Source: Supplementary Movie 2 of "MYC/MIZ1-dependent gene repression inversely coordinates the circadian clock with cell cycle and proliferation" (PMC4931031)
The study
The authors switch on normal or mutant MYC in human U2OS cells, or deplete MYC, and follow circadian clock genes and cell proliferation.

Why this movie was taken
It tests a mutant MYC. The U2OS t-rex cells carry doxycycline-inducible, V5-tagged MYC V393D, a variant made alongside V394D, a mutant known to be impaired in its interaction with the protein MIZ1. The cells also carry Rev-VNP, a destabilized, nuclear Venus fluorescent protein driven by the mouse Rev-erbα promoter (green; reports activity of this clock gene promoter). Cells were synchronized with dexamethasone and washed before filming. Left panel (Ctrl): PBS. Right panel (MYCox): doxycycline, to induce the mutant MYC. Images were taken hourly on an IncuCyte ZOOM; the printed clock runs from day 0, 0:00 to day 4, 5:00. Scale bar 300 µm; each field is 1.58 x 1.19 mm, and its clock and scale labels are turned on their side.

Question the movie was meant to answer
How does the Rev-VNP signal behave over several days in synchronized cells with and without induction of MYC V393D?

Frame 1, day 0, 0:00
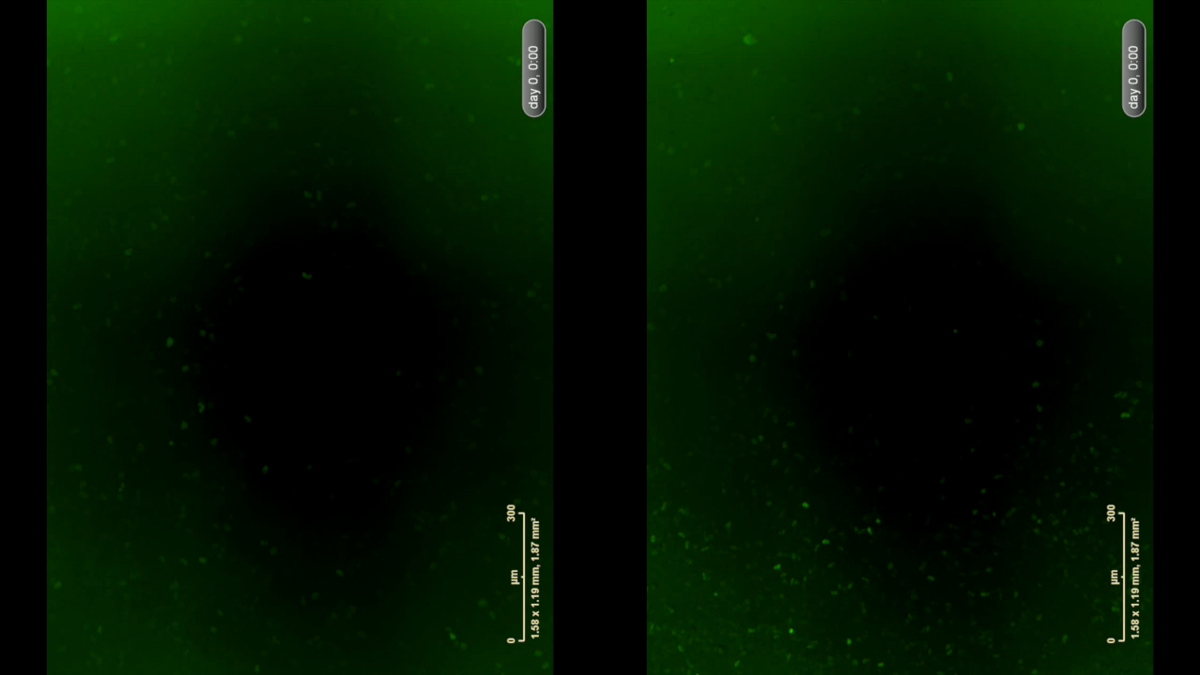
Each U2OS cell carries its own circadian clock. CLOCK and BMAL1 bind E-boxes and drive genes including Rev-erbα, Per and Cry; PER and CRY proteins later inhibit CLOCK-BMAL1, while REV-ERBα represses BMAL1, so Rev-erbα transcription rises and falls about once a day. Rev-VNP reports that promoter from the nucleus, and because the Venus is destabilized, nuclei should dim soon after transcription drops. Dexamethasone, acting through the glucocorticoid receptor, aligns the cells so that their rhythms can add up across the population.

MYC also binds E-boxes with MAX, so it can activate Rev-erbα, and with MIZ1 it can repress other genes. The induced V393D mutant asks whether MYC still disturbs the clock when, presumably like V394D, it binds MIZ1 poorly.

At the start, reporter output is low in both cultures: most detectable nuclei are faint specks, with a few brighter ones, so cells differ in promoter activity or reporter content. The doxycycline culture has more visible nuclei, crowded toward one end, probably from uneven seeding rather than mutant MYC action. The broad glow and dark centre are uneven background, so nuclei there are hard to compare. One time point cannot reveal phase or rhythm.

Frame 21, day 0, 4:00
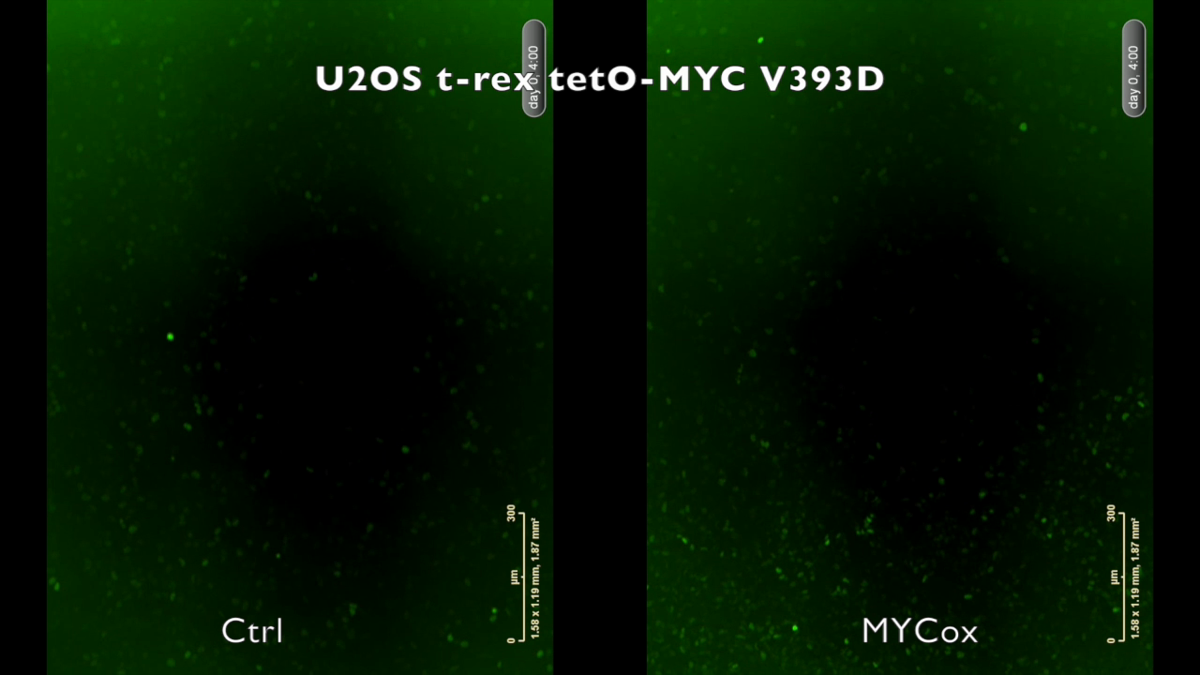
Both cultures are beginning to raise Rev-VNP output: by 4 h, more faint nuclei stand out than at the start, including around the dark centre, and most of the gain comes after the first hour or two. Four hours is too short for division to supply so many new nuclei, so existing cells have probably crossed the detection threshold as Venus accumulates and matures. A small change in focus could add to this.

The shared direction suggests a response to synchronization rather than to mutant MYC. In other work, glucocorticoid lowers Rev-erbα expression, so washing out dexamethasone may release the promoter while CLOCK-BMAL1 drive builds. MYC V393D should be accumulating in the doxycycline culture, but no separate effect is visible yet.

One control cell became compact and much brighter than its neighbours, probably by rounding up for mitosis or death, which concentrates its Venus; it need not reflect the promoter. A rise alone does not yet show a rhythm.

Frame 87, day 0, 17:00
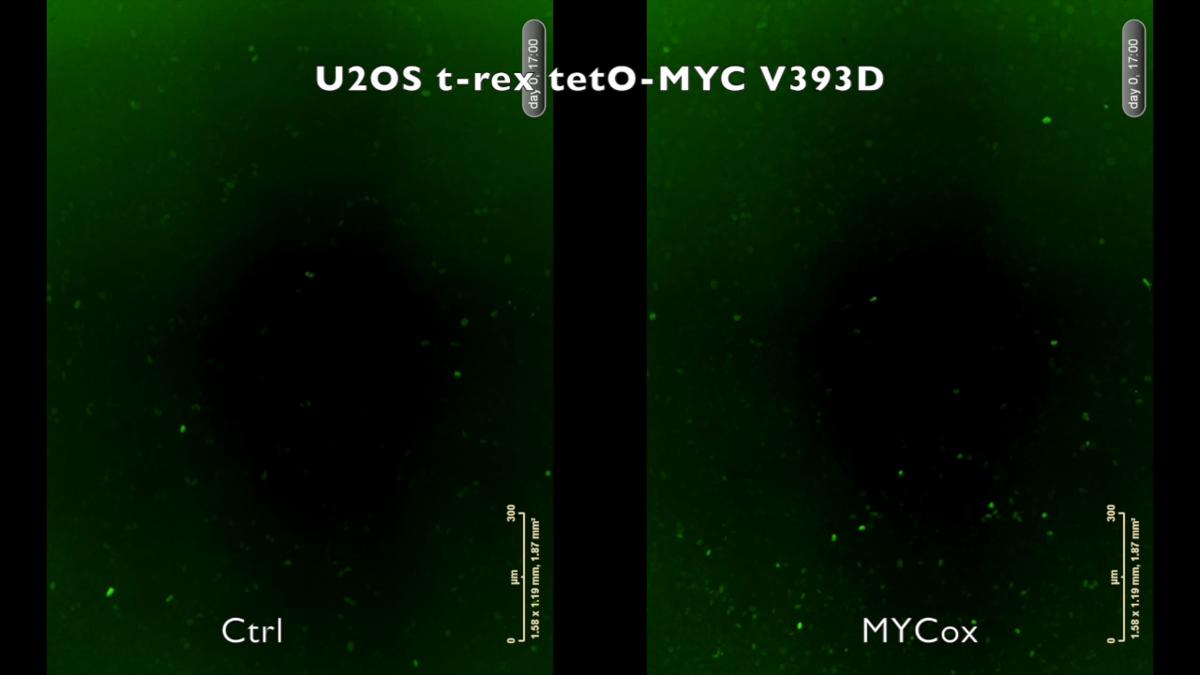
Most cells in both cultures have now switched Rev-VNP output down, the first falling phase after synchronization. The many faint nuclei persist through about 8 h, thin out between 10 and 12 h, and are sparse by 15-17 h, most obviously in the crowded part of the doxycycline culture. PER and CRY have probably accumulated and are now inhibiting CLOCK-BMAL1 at the promoter, while the destabilized Venus is degraded without being replaced. Cell loss or focus drift could contribute, but a gradual, shared dimming fits the clock better.

Inducing MYC V393D has not held the reporter high or clearly shifted this decline, although uneven seeding prevents comparison of amplitude.

A minority of nuclei stay bright or become brighter in both cultures, more of them with doxycycline. They may be out of phase, poorly synchronized, or compact and dying. The bright control cell seen at 4 h was gone by 6 h, supporting a transient rounding or death event. A second rise is needed to show a rhythm.

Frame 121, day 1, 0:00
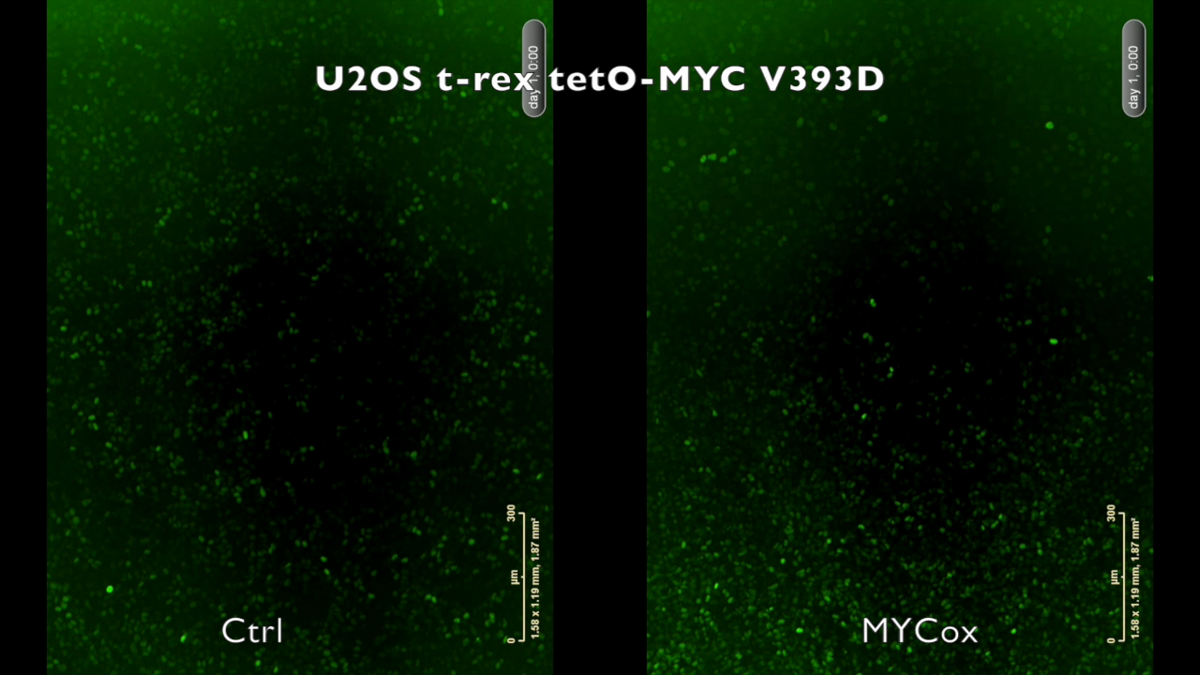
Most cells in both cultures have switched Rev-VNP back on, giving the second rise that the clock model predicted. Output stays near its trough until about 19 h, lifts faintly at 20-21 h, then climbs steeply from 22 h, until at 24 h far more nuclei are visible than in the first rise. Probably PER and CRY have been degraded, freeing CLOCK-BMAL1 to drive the promoter, and new Venus is outpacing its breakdown.

Because nuclei return within hours across both fields, too fast for division to supply them, the earlier dimming was mainly lost expression rather than lost cells. A gradual climb in both wells also argues against a focus jump.

Cells given doxycycline recover on nearly the same schedule, so MYC V393D, if well induced, has not blocked this restart. Within that culture the timing is uneven: the crowded end climbs together with controls, while the sparse end trails it by an hour or more. Cell density may therefore shift the timing, or the visibility, of the rise apart from any action of the mutant. A few nuclei stayed bright throughout the trough, so they probably do not follow the shared rhythm. Further cycles will test whether it persists.

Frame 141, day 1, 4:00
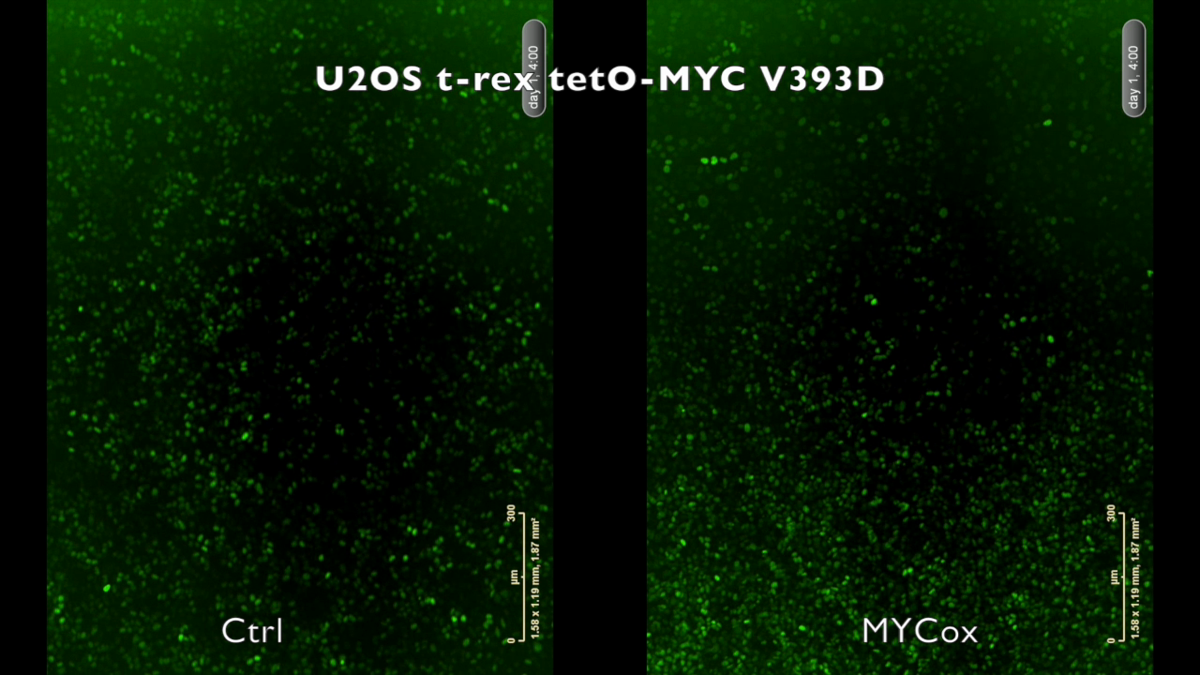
Cells in both cultures are still driving Rev-VNP upward toward a second peak, so Venus synthesis continues to exceed its breakdown. Nuclei brighten steadily from hour to hour between 24 and 28 h, and fainter ones emerge around the dark centre, with no clear plateau yet. CLOCK-BMAL1 is probably still activating the promoter, before newly made PER and CRY build up enough to shut it down. Because the first high phase spanned roughly 4-8 h, a high state at 28 h fits a period of about a day.

With MYC V393D induced, the rise is as sustained as in control, so the mutant has not visibly blunted this activation. The crowded end of that culture gains most, but cell number confounds amplitude. This second wave is stronger than the first in both wells; better reporter accumulation, more cells after a day of growth, or fading glucocorticoid repression could each contribute.

A few unusually large, faint nuclei now show in the sparser doxycycline region; they may be polyploid or flattened cells, or slightly out of focus.

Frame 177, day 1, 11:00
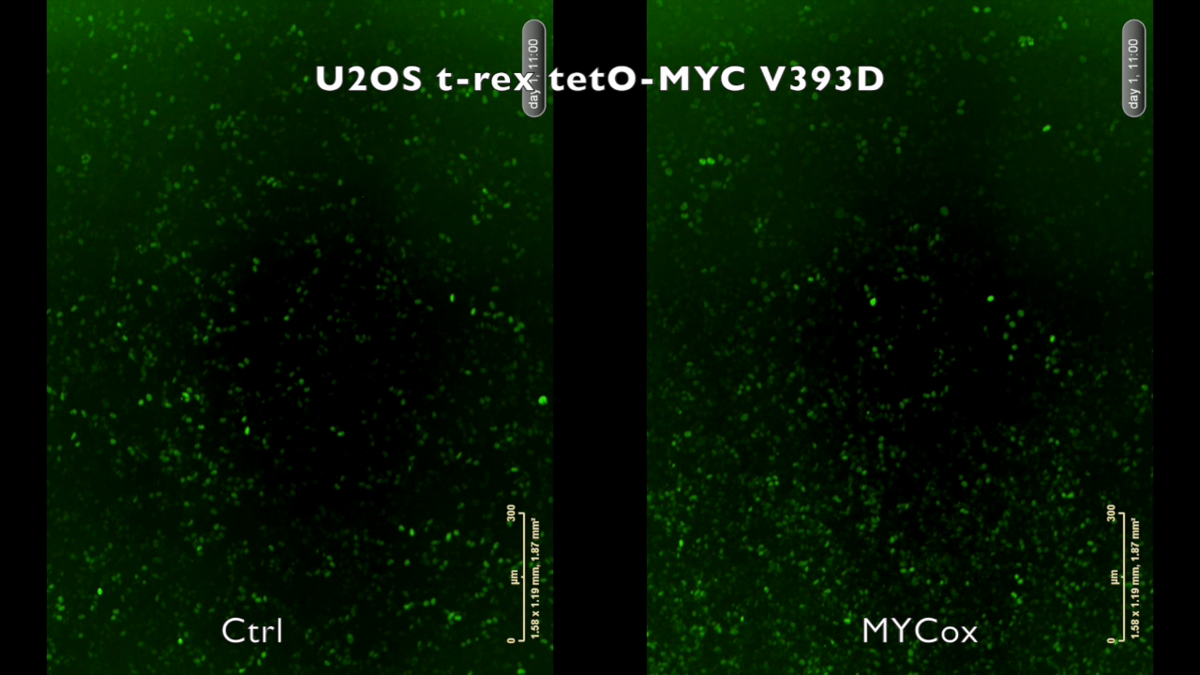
Most cells in both cultures have passed their second peak and are switching Rev-VNP down again, which turns the earlier rise and fall into a repeating rhythm. Nuclei hold high output until about 30 h, begin to soften around 31-32 h, and are clearly dimmer and sparser by 34-35 h, though not yet at trough. PER and CRY have probably built up again and are inhibiting CLOCK-BMAL1, while existing Venus is degraded faster than it is replaced. The first decline came at roughly 8-12 h, so this one follows about a day later.

Cells induced for MYC V393D fall over the same hours as controls, so the mutant has neither held the promoter on nor visibly abolished the repressive phase. Hourly frames and uneven density could still hide a small shift in timing or amplitude.

A few nuclei near the dark centre of the doxycycline culture stay bright, and one brightens as its neighbours fade; out-of-phase or compact, dying cells could explain this.

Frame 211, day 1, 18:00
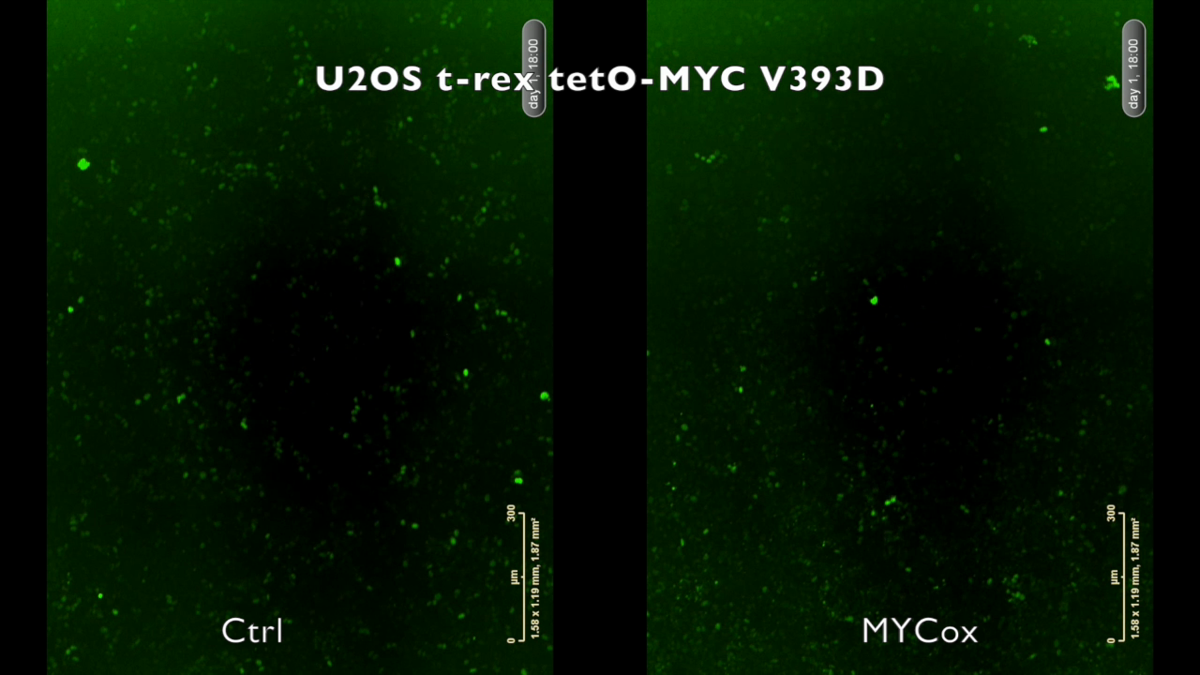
Most cells in both cultures have carried Rev-VNP down into a second trough, so the repressive half of the cycle has now run twice. Nuclei lose much of their signal by about 38 h, then fade more slowly. PER and CRY probably still hold CLOCK-BMAL1 down while leftover Venus is degraded. The first trough lay near 17 h, so this low state again fits a period of about a day.

Control cells reach their low point at about 40-41 h, and by 42 h a few more faint nuclei show, so the earliest controls are probably already restarting. Cells induced for MYC V393D keep fading to 42 h, which suggests that they are an hour or so behind. Their crowded end falls from densely lit to roughly a quarter of its peak signal, which argues against the mutant keeping the promoter on. In neither culture is this trough as empty as the first.

Of two bright nuclei near the dark centre with doxycycline, one fades late, as an out-of-phase cell would, while the other stays bright. New compact, bright cells or clumps in both wells are probably rounding or dying.

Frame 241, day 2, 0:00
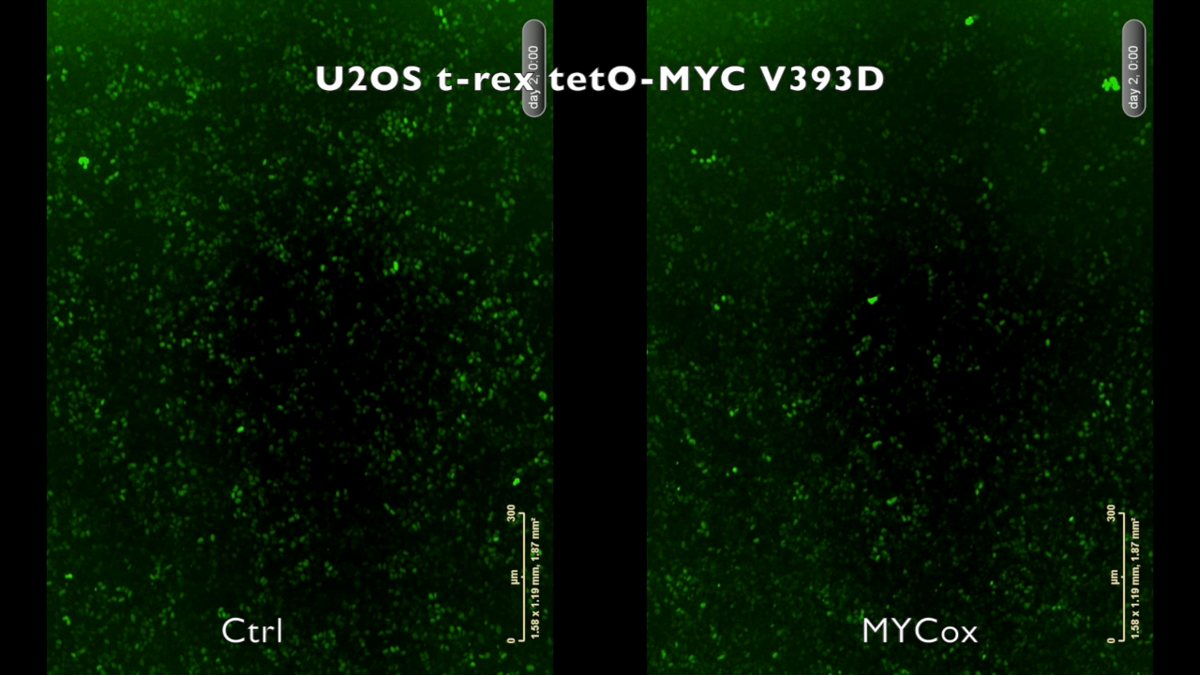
Most cells have started a third round of Rev-VNP expression, so the clock has restarted again without a new dexamethasone pulse. Control nuclei lift from the trough at about 43 h and climb steadily, until at 48 h they are dense even around the dark centre. The previous lift began at about 20 h, so the cycle still runs at about a day; PER and CRY have probably cleared again, releasing CLOCK-BMAL1.

Cells induced for MYC V393D also restart, but trail by one to two hours: they lift at about 44-45 h and most are still dimmer at 48 h. The crowded end nearly keeps pace with controls, while the sparse end is furthest behind, as it was at the second rise. Sparse seeding could therefore account for part of the lag, although a small phase delay, weaker amplitude or altered cell growth remain possible.

One compact, bright control cell breaks up and fades by 48 h, consistent with death, although division is possible. The bright cell near the dark centre with doxycycline persists.

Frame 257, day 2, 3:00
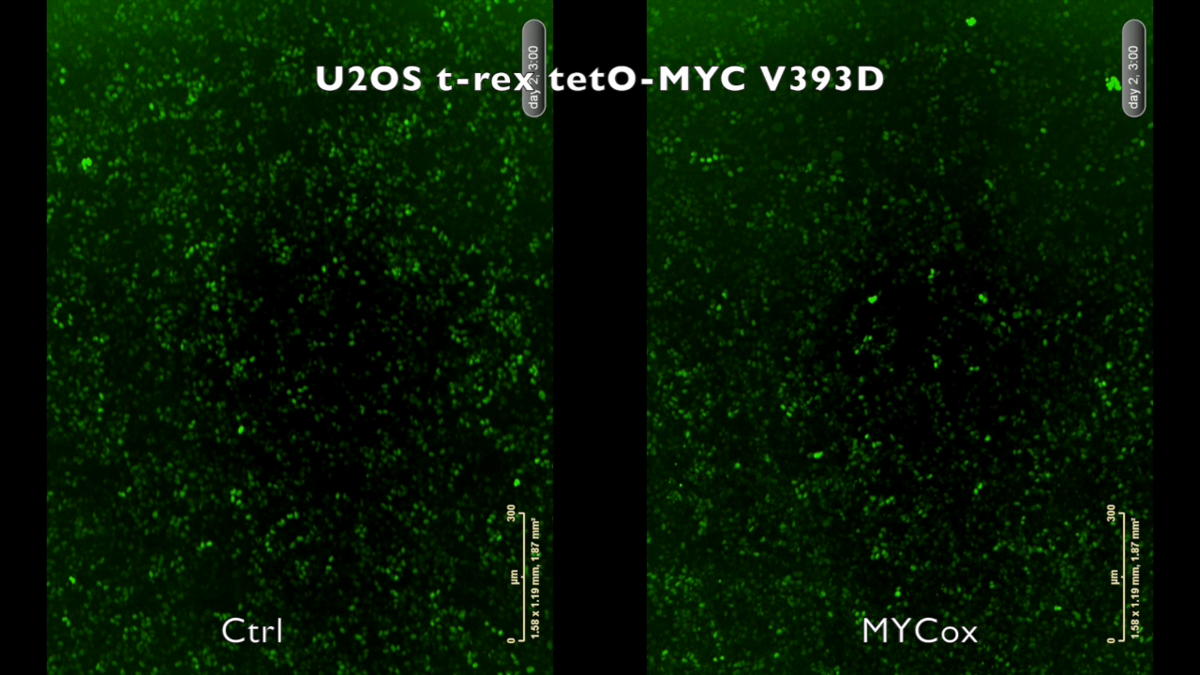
Most cells in both cultures are still raising Rev-VNP toward a third peak, so new Venus continues to outpace its breakdown. Control nuclei brighten at each hourly step from 48 to 51 h, including the faint ones around the dark centre, with no plateau yet. This matches the second climb at 24-28 h, so CLOCK-BMAL1 is probably again driving the promoter before PER and CRY build up.

Cells induced for MYC V393D climb just as clearly. At their crowded end the signal now about equals that of controls, whereas the sparse end stays well below. The mutant has therefore not blocked the third activation, and the overall gap comes largely from the thinly populated region. Because both cultures are still rising, a short delay cannot yet be told from a weaker amplitude.

A bright control cell beside the dark centre fades and spreads while its neighbours brighten, so it is out of phase, flattening after rounding, or dying. Near the dark centre with doxycycline, a few more compact, bright cells appear, probably rounding for division or death.

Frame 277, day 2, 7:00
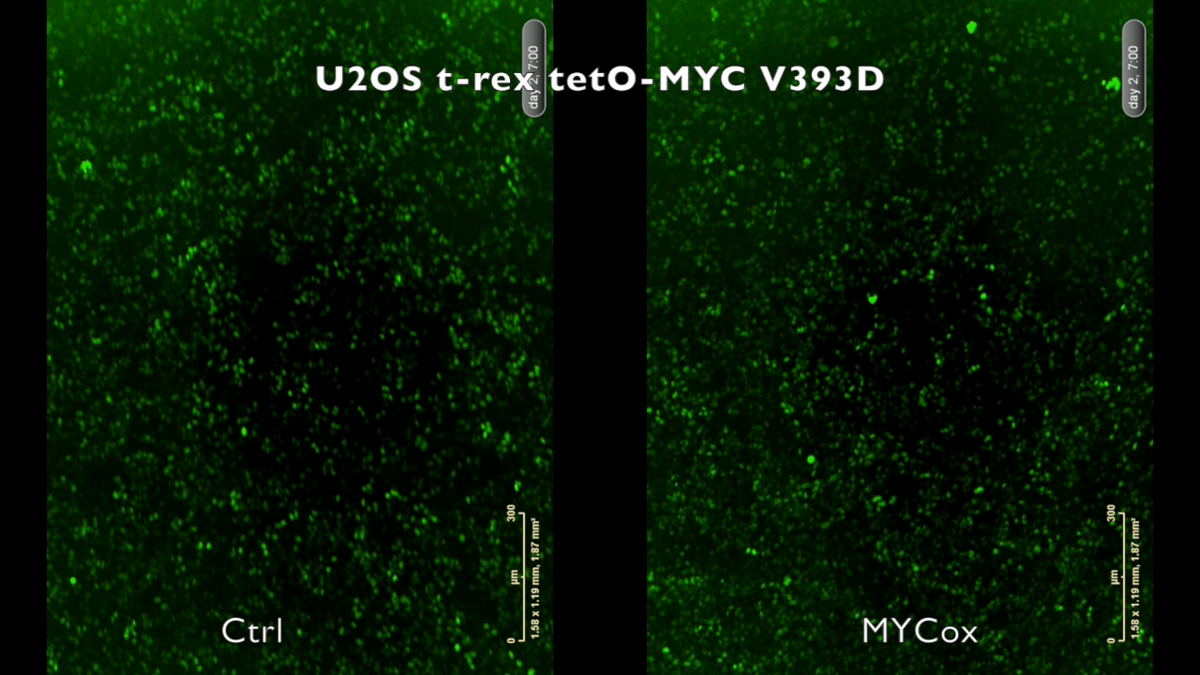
Control cells appear to be reaching their third Rev-VNP peak, where Venus synthesis and breakdown come into balance. Their nuclei brighten a little more to about 52 h, then hold roughly steady to 55 h. The second peak held until about 30 h, so a period of about a day still fits. PER and CRY are probably building up again, but no clear decline shows yet. Control nuclei look smeared from 53 h, probably from a focus change, which could hide a small further rise.

Cells induced for MYC V393D gain until about 54 h and then level off too, narrowing the gap with controls. This catching up favours a modest delay over a failure to activate the promoter. Their crowded end now signals at least as strongly as controls, while the sparse end remains dimmer, so the lower overall level probably reflects cell number as well as any change in amplitude. When their decline begins will be the better test.

Near the dark centre, one bright doxycycline-treated cell persists, still unresponsive to the shared rhythm.

